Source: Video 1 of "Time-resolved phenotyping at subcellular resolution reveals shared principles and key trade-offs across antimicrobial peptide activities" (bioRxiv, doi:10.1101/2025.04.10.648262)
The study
The authors film single Escherichia coli cells in microwells at 37°C while adding antimicrobial peptides, and measure growth, the state of the outer and inner membranes, and effects inside the cell.

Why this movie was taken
It is the example cell for the membrane assay. Strain CJW7845 carries free mScarlet-I in the periplasm (magenta) and free mTagBFP2 in the cytoplasm (cyan). Cecropin A (2X MIC) is spiked in during filming, about 20 min after the start according to the general methods, together with SYTOX Green (green), a membrane-impermeant dye that binds nucleic acids. Top row: phase contrast, mScarlet-I, mTagBFP2, and SYTOX Green at two display ranges (low and high DR, probably dynamic range). The yellow outline is probably the cell mask. Bottom row: cell length and the fluorescence of each channel plotted against time. Vertical red dashed and dotted lines appear in the plots; their meaning is not stated. One frame per min; the clock (h:min) runs from 00:01 to 01:58. Scale bar length not given.

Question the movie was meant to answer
Does the peptide affect the cell's growth and the integrity of each of its two membranes, and if so when?

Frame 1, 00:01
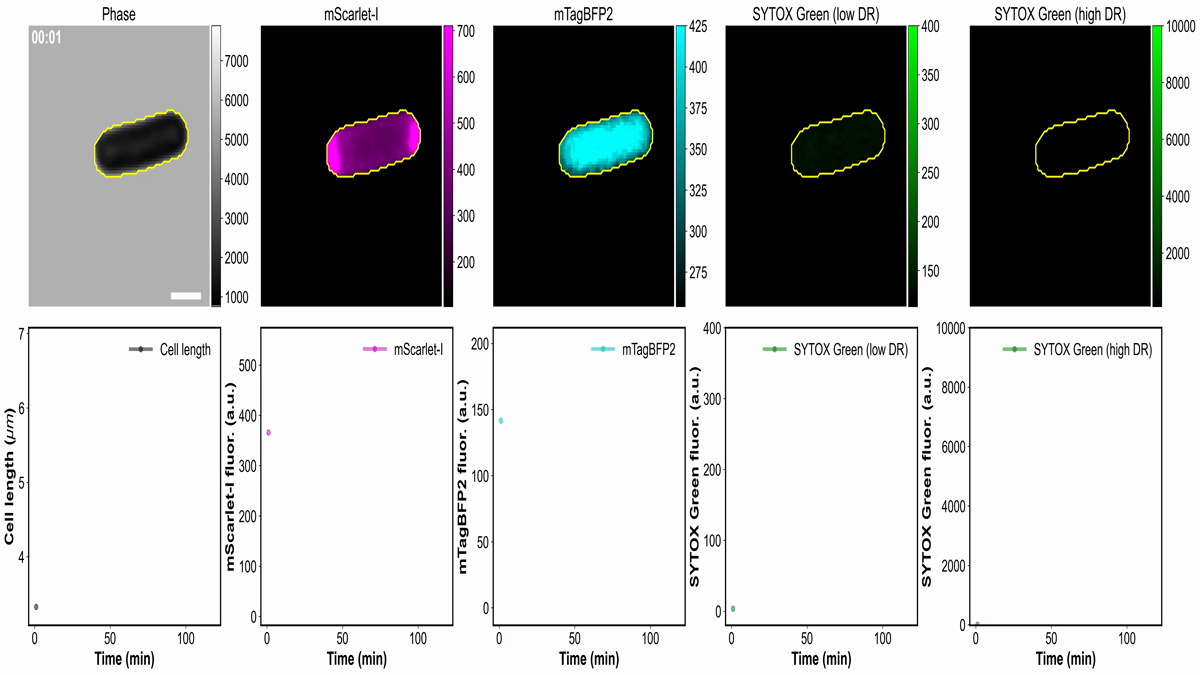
This Escherichia coli cell keeps two compartments apart with two membranes. The outer membrane, faced with lipopolysaccharide, holds proteins in the periplasm; the inner membrane encloses the cytoplasm and DNA and sustains the proton gradient that powers much of the cell's work. Free mScarlet-I should escape if the outer membrane opens to proteins, and free mTagBFP2 if the inner one does as well. SYTOX Green must cross both to reach nucleic acids, but being small it could enter through lesions too narrow for either protein. Cecropin A is a cationic, amphipathic helix known from other work to bind and disrupt such membranes.

For now both compartments look intact. mTagBFP2 fills the cell interior, while mScarlet-I is concentrated in caps at the two poles, where mTagBFP2 fades. The periplasm is therefore probably wider at the poles, perhaps because the cytoplasm has pulled back slightly there, as in mild plasmolysis. The phase-dark body indicates a dense, protein-rich cytoplasm, and the cell, about 3.3 µm long, shows no clear division constriction. SYTOX Green is near zero, but the dye is probably not yet present, so this sets a baseline rather than testing the barrier. One time point cannot show growth.

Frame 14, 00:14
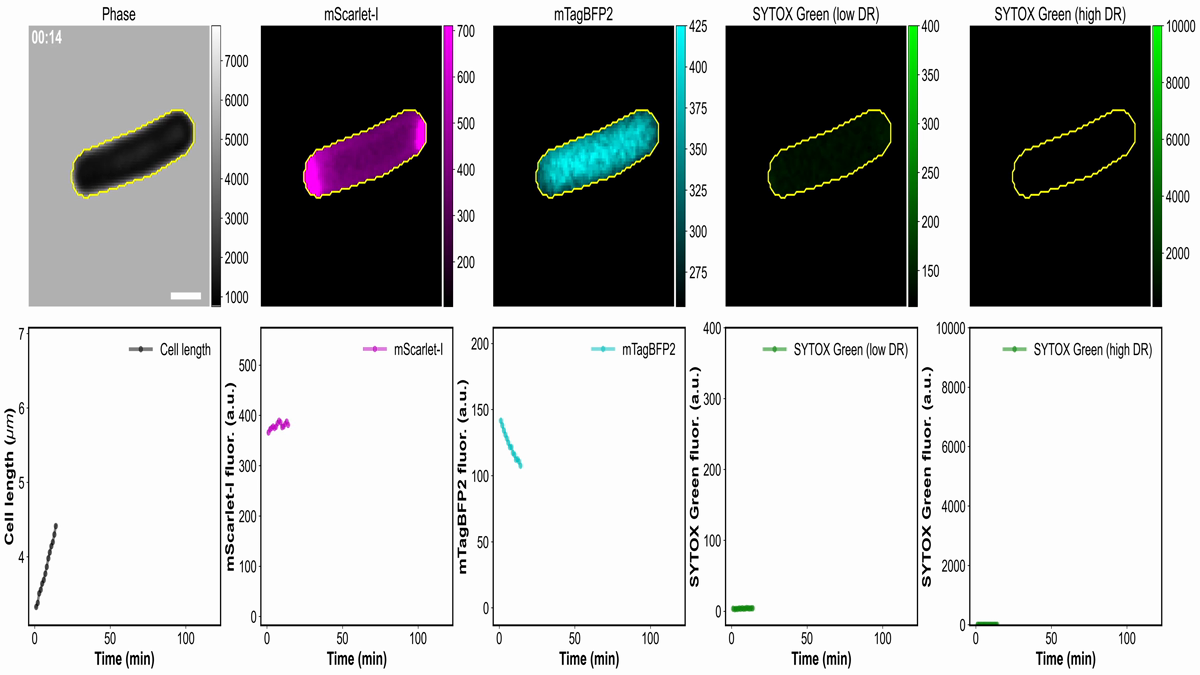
The cell is growing fast, before the expected peptide addition. It lengthens steadily from about 3.3 to 4.4 µm in 13 min, which would double its length in roughly 31 min, and shows no clear constriction. In *E. coli*, such growth comes mainly from new wall inserted along the sides, with matching expansion of both membranes.

The cell keeps its periplasmic mScarlet-I slightly above its starting level, so synthesis and export probably keep pace with the growing volume. Cytoplasmic mTagBFP2 falls by about a quarter. If the plot shows mean intensity, growth without net new fluorescent protein would dilute it by about that much; photobleaching may contribute. Leakage is unlikely while the cell grows steadily and retains mScarlet-I. Flat SYTOX Green adds little, as the dye is probably still absent.

The polar mScarlet-I caps persist through this growth, so a lasting enlargement of the polar periplasm, perhaps from abundant reporter, now seems likelier than the transient plasmolysis suggested earlier.

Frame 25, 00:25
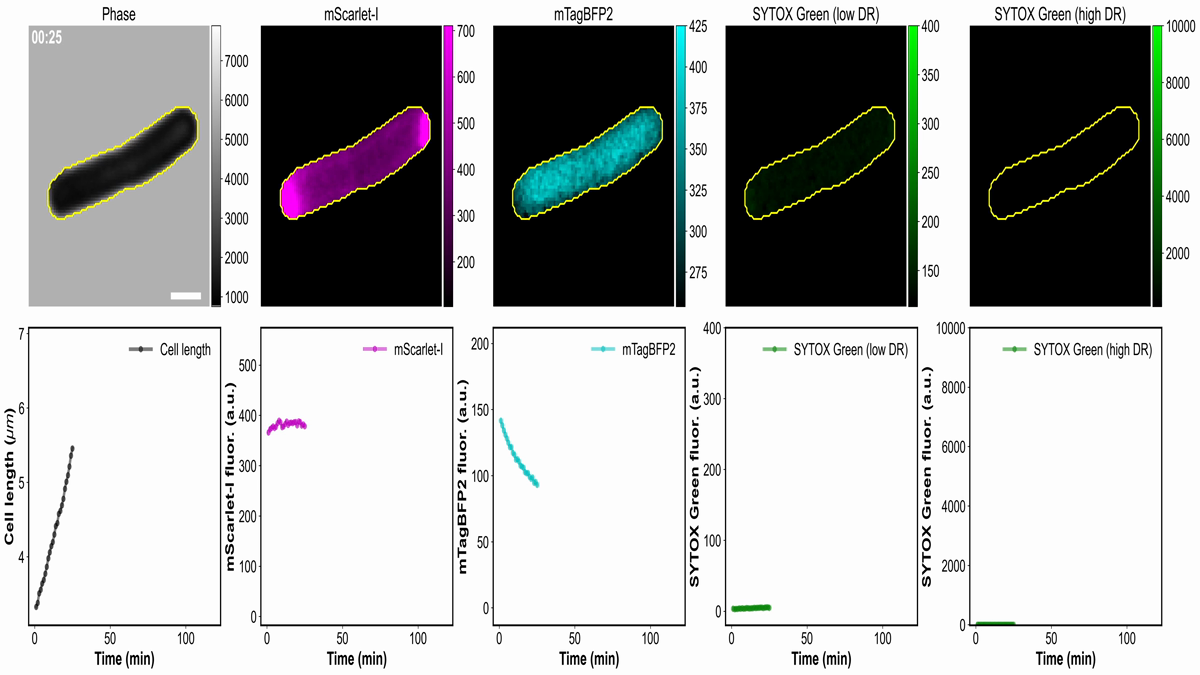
The cell keeps growing and shows no sign of having met cecropin A yet. It lengthens from about 4.4 to 5.45 µm in 11 min without a break around 00:20, so wall and membrane synthesis and the energy supply behind them still seem sound. The raw SYTOX Green signal inside the outline is no higher than at the start, whereas dye arriving in the medium should lift it even over an intact cell, as it does in another cell of this study. The dye, and probably the peptide added with it, has therefore not reached this cell, so this is still untreated growth. A slight waist near midcell may be the first sign of division, but it is hard to separate from the cell's bend.

Both membranes hold their proteins. Periplasmic mScarlet-I stays near 380, and mTagBFP2 falls only about 14%, less than the roughly 19% that this elongation alone would cause if the plot shows mean intensity. That suggests some net mTagBFP2 production and argues against leakage. The mScarlet-I cap at one pole has widened by about a quarter since 00:14, so the polar periplasm there is probably still enlarging as the cell grows.

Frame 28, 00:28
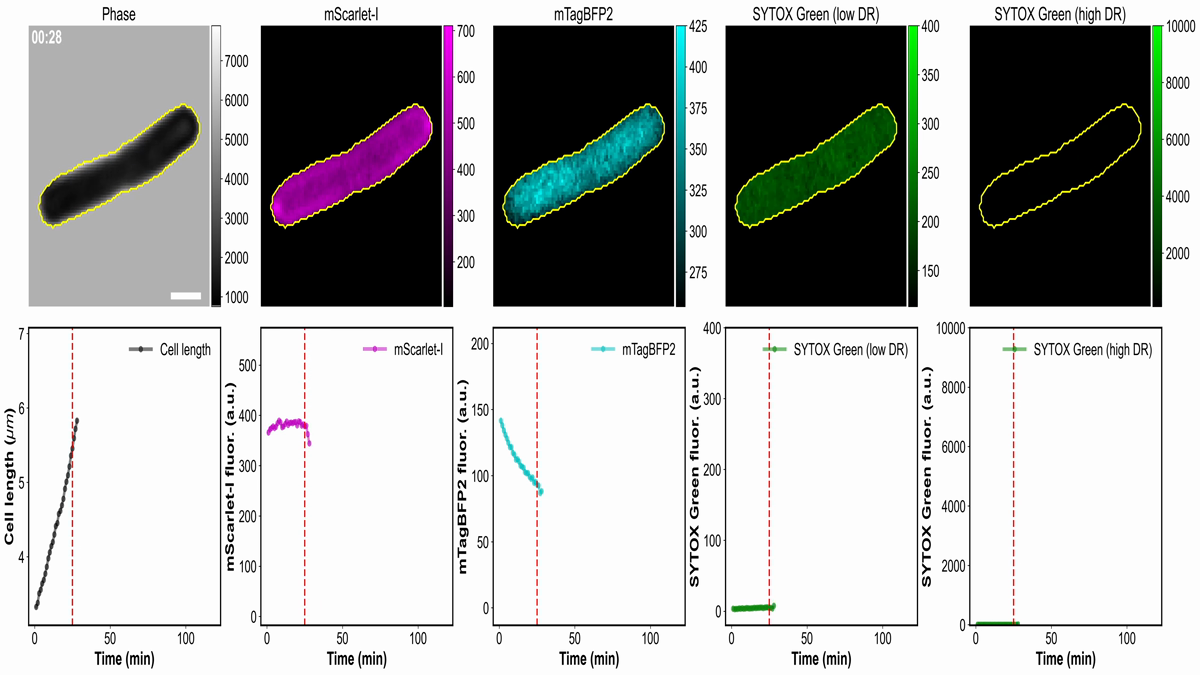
The cell's envelope shows its first disturbance, within a minute or two of the added solution reaching it. The raw SYTOX Green signal inside the outline starts to rise at 00:27 and is clearly higher at 00:28, evenly from pole to pole and edge to centre, while the plotted signal barely moves. If the plot subtracts background, the dye is now mostly outside and being excluded. Cecropin A, probably added with it near the dashed line at 25 min, has probably arrived too.

mScarlet-I keeps its polar caps through 00:27, then by 00:28 it spreads almost evenly around the cell. The sides brighten by about half as the caps fade, and remain slightly brighter at the edges than along the centre line, so the protein is probably still periplasmic. The plotted signal is down only about 10%, so modest leakage is possible. Peptide binding to lipopolysaccharide may have loosened the outer membrane. Cytoplasm pushing back into the polar spaces is less likely, as mTagBFP2 does not detectably advance toward the poles. Adding solution is probably not enough either: in another cell of this study, whose outer membrane held, the caps stayed polar for about 30 min after the dye arrived.

The inner membrane still seems sound to protein. Elongation continues without slowing, to about 5.85 µm, and mTagBFP2 falls only about as much as dilution predicts.

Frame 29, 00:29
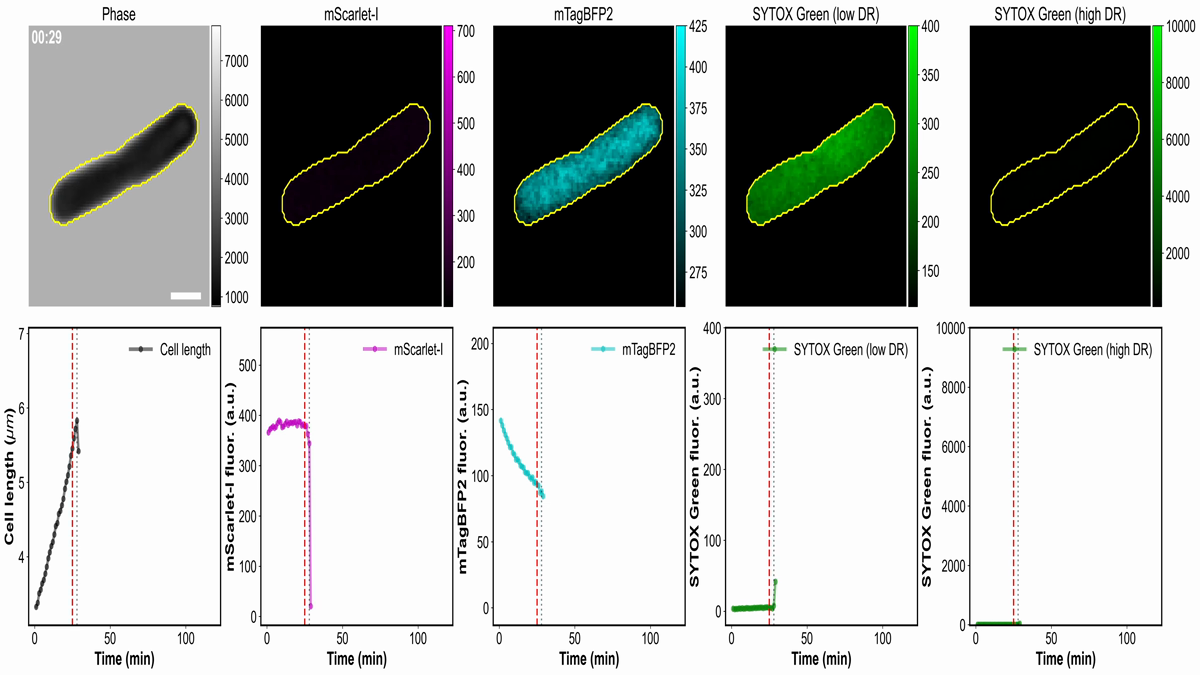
The cell's outer membrane has failed, and growth has stopped. mScarlet-I falls from about 345 to 20 within one minute, with no cap or rim left, so the periplasm has probably emptied through openings wide enough for a folded protein; bleaching would not be so sudden. This favours peptide damage over a simple osmotic shift as the cause of the redistribution at 00:28.

The inner membrane still holds protein: mTagBFP2 slips only from about 88 to 84 and fills the cytoplasm. It may no longer hold small molecules, though. SYTOX Green rises from about 7 to 42 throughout the cell body, still tiny on the high range, so a little dye is probably crossing to nucleic acids, although some could be bound in the envelope.

The cell also shortens from about 5.85 to 5.4 µm, mostly at one end, too fast for wall remodelling. Leaking ions and solutes probably lower turgor, letting the stretched wall recoil; loss of the outer membrane's mechanical support may contribute.

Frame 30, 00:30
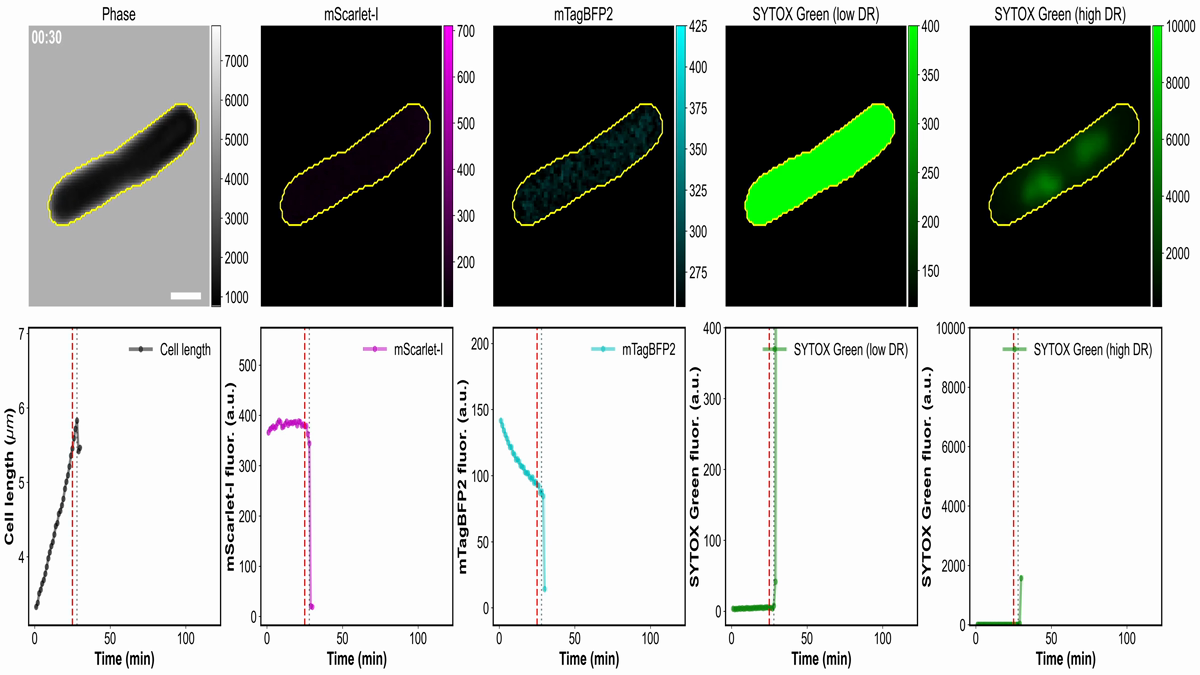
The inner membrane has now opened to proteins, about a minute after the outer one. mTagBFP2 drops from about 84 to 14, leaving a faint, patchy trace, so most of this roughly 27-kDa protein has probably escaped through the envelope. Bleaching would not be so abrupt, and mTagBFP2 tolerates acid too well for a pH change to explain the loss.

SYTOX Green now enters freely, rising from about 42 to 1,600. It concentrates in two bodies on either side of midcell, almost certainly nucleoids of replicated, separated chromosomes, which supports the idea that the cell was approaching division. The fainter signal between them may be dye bound to RNA. The weak, diffuse signal at 00:29 was therefore only the start of dye entry.

The cell has not burst. It stays rod-shaped, phase-dark and about 5.45 µm long, so the wall probably holds while much of the dense material, such as DNA and ribosomes, remains inside. The shortening has stopped, as expected if turgor has already been lost.

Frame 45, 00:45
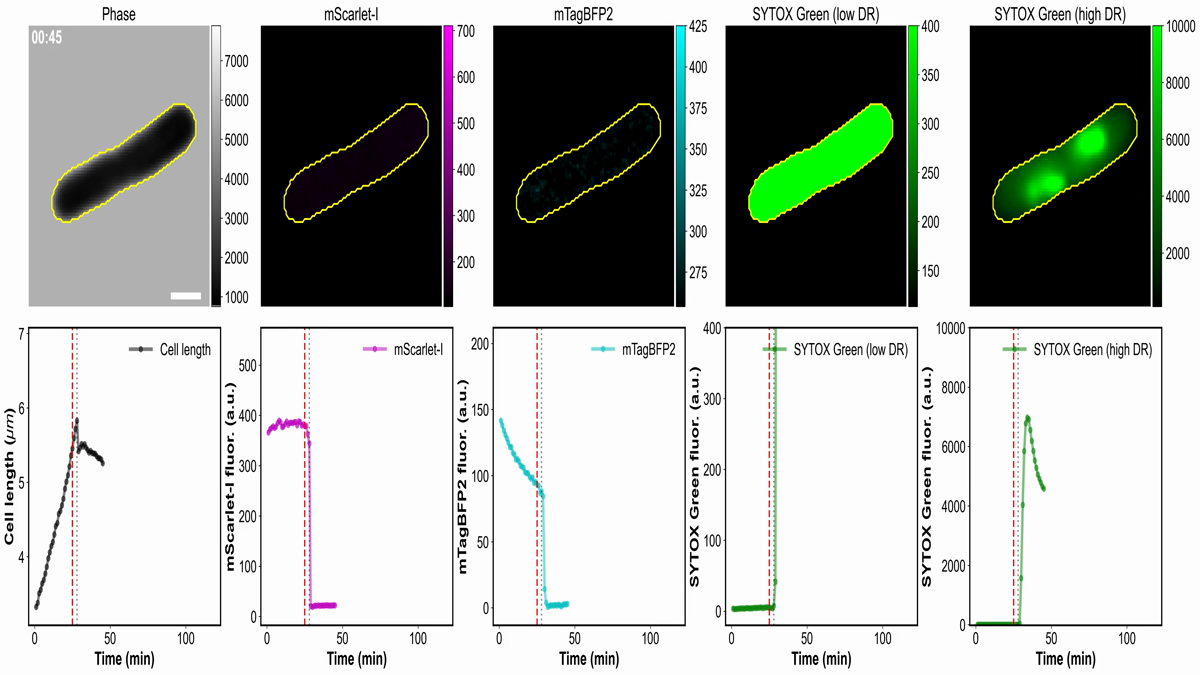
The cell is now a permeable shell, showing no recovery. mTagBFP2 drains to near zero within about two minutes and stays there, while mScarlet-I remains at its floor, so neither compartment visibly refills.

SYTOX Green keeps entering and binding nucleic acids, climbing to about 7,000 by 00:34, when sites are probably filled or equilibrium is reached. It then declines to about 4,600. The signal at the poles and between the nucleoids falls by about a third or more, and the bright cores look smaller and rounder, though display saturation exaggerates their earlier breadth. Wholesale escape of ribosomes is an unlikely cause: in another cecropin A-treated cell of this study, a ribosomal protein label stays inside for 15 min after mTagBFP2 is lost, while the DNA label condenses. Partial RNA breakdown, cationic peptide displacing dye, photobleaching or dye self-quenching could contribute, so the fall does not show resealing. In LL-37-treated *E. coli*, peptide floods the cytoplasm and rigidifies the chromosome (PMC6338858), so binding of cecropin A to nucleic acids is plausible here.

The cell briefly holds near 5.5 µm, then shortens slowly to about 5.25 µm. This slower phase probably reflects continued loss of contents as the wall relaxes. The cell remains rod-shaped and phase-dark, so it has retained much of its dense material.

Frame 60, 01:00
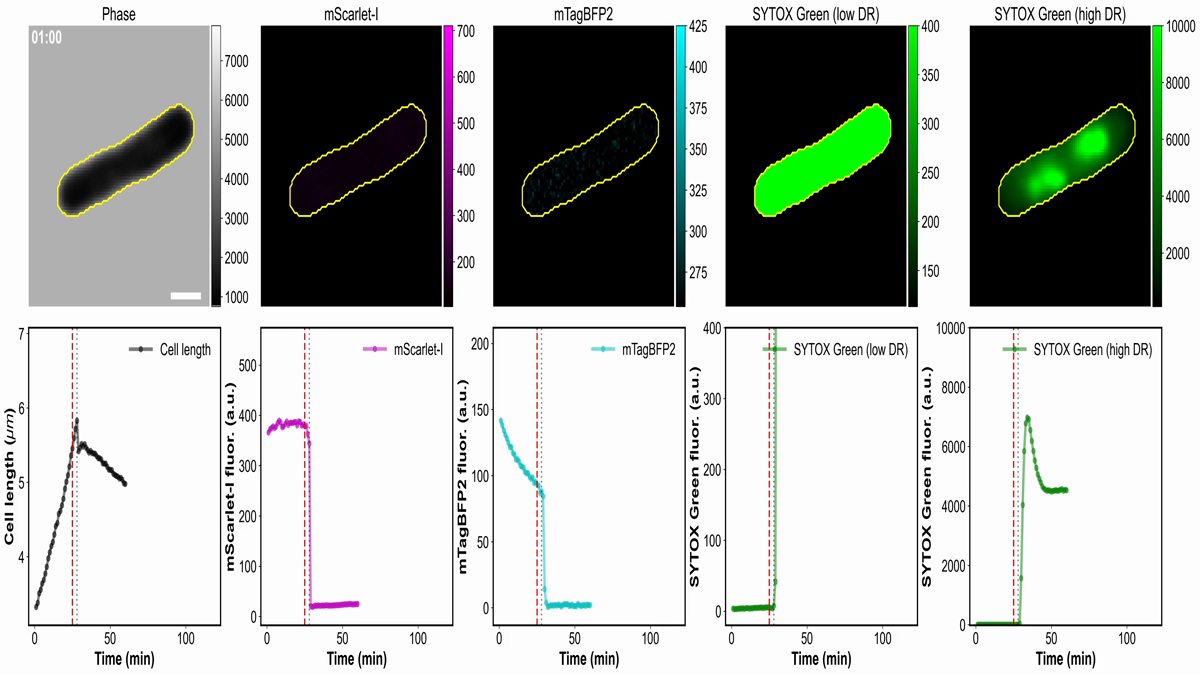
The dead cell keeps contracting although its SYTOX Green signal has levelled off. The signal stops falling at about 4,500 by roughly 00:48 and then stays flat, with two bright nucleoids still separate. Bleaching alone should have continued under repeated imaging unless fresh dye replaced it, so the plateau favours a process that ran its course, such as loss of RNA or peptide competing with dye until equilibrium. What remains is probably mostly chromosomal DNA plus some trapped RNA.

The cell shortens almost steadily, from about 5.25 to 4.97 µm, some 15% below its peak. Contraction therefore does not track the dye loss. With turgor probably gone, elastic recoil should be quick, so slow escape of proteins or compaction of the remaining contents may be letting the envelope draw inward; peptide binding inside could contribute. For LL-37, slow shrinkage has been attributed to peptide stiffening the peptidoglycan (PMC6338858), though there it began before the inner membrane opened. A mask following fading cell edges could exaggerate the change.

mScarlet-I and mTagBFP2 remain at their floors, so the cell shows no sign of refilling either compartment or resuming growth.

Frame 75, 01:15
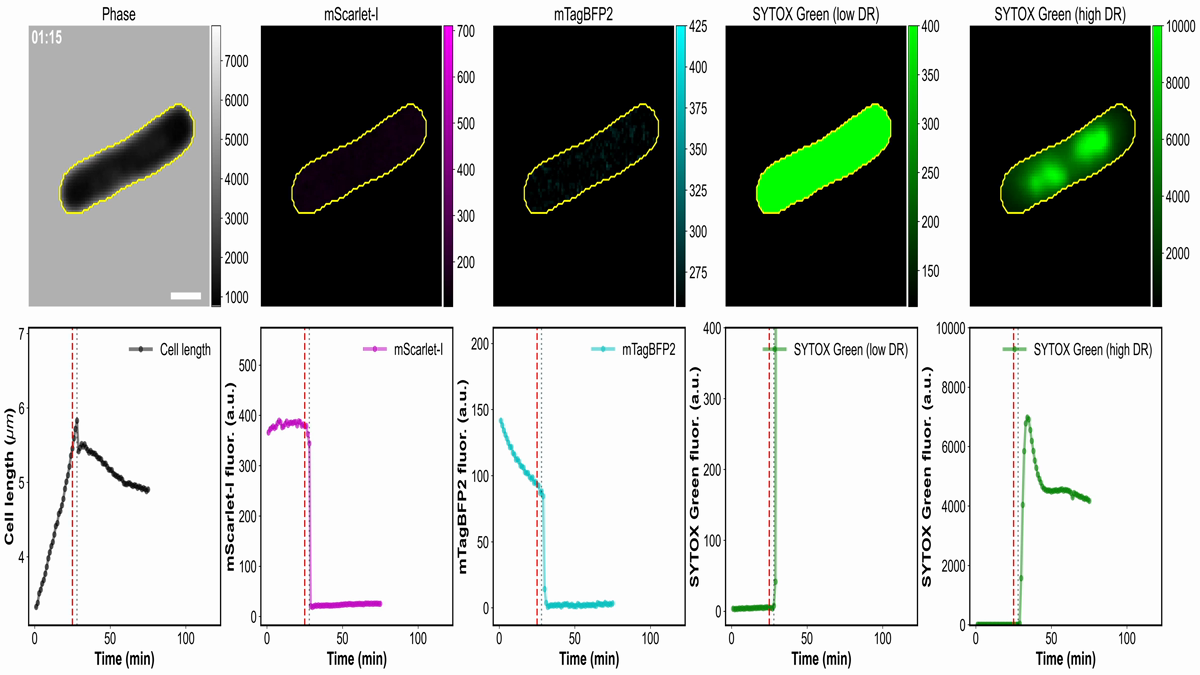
The dead cell's contraction is nearly finished. It shortens only from about 4.97 to 4.9 µm in 15 min, roughly a quarter of the previous rate, so the envelope has probably come close to its relaxed length around the dense material still inside. That fits slow draining or compaction of contents running its course, with no growth machinery at work.

SYTOX Green begins to fall again at about 01:03, from about 4,500 to 4,200. The drop starts with a small, uneven dip that coincides with a brief paling in phase contrast, so a focus change probably causes the dip, but the decline then continues. Slow nucleic acid loss, further dye displacement by peptide, or bleaching no longer balanced by fresh dye could explain it. The two nucleoids stay separate and in place, so their DNA has not visibly dispersed.

Both fluorescent proteins remain near their floors, giving no evidence of membrane repair.

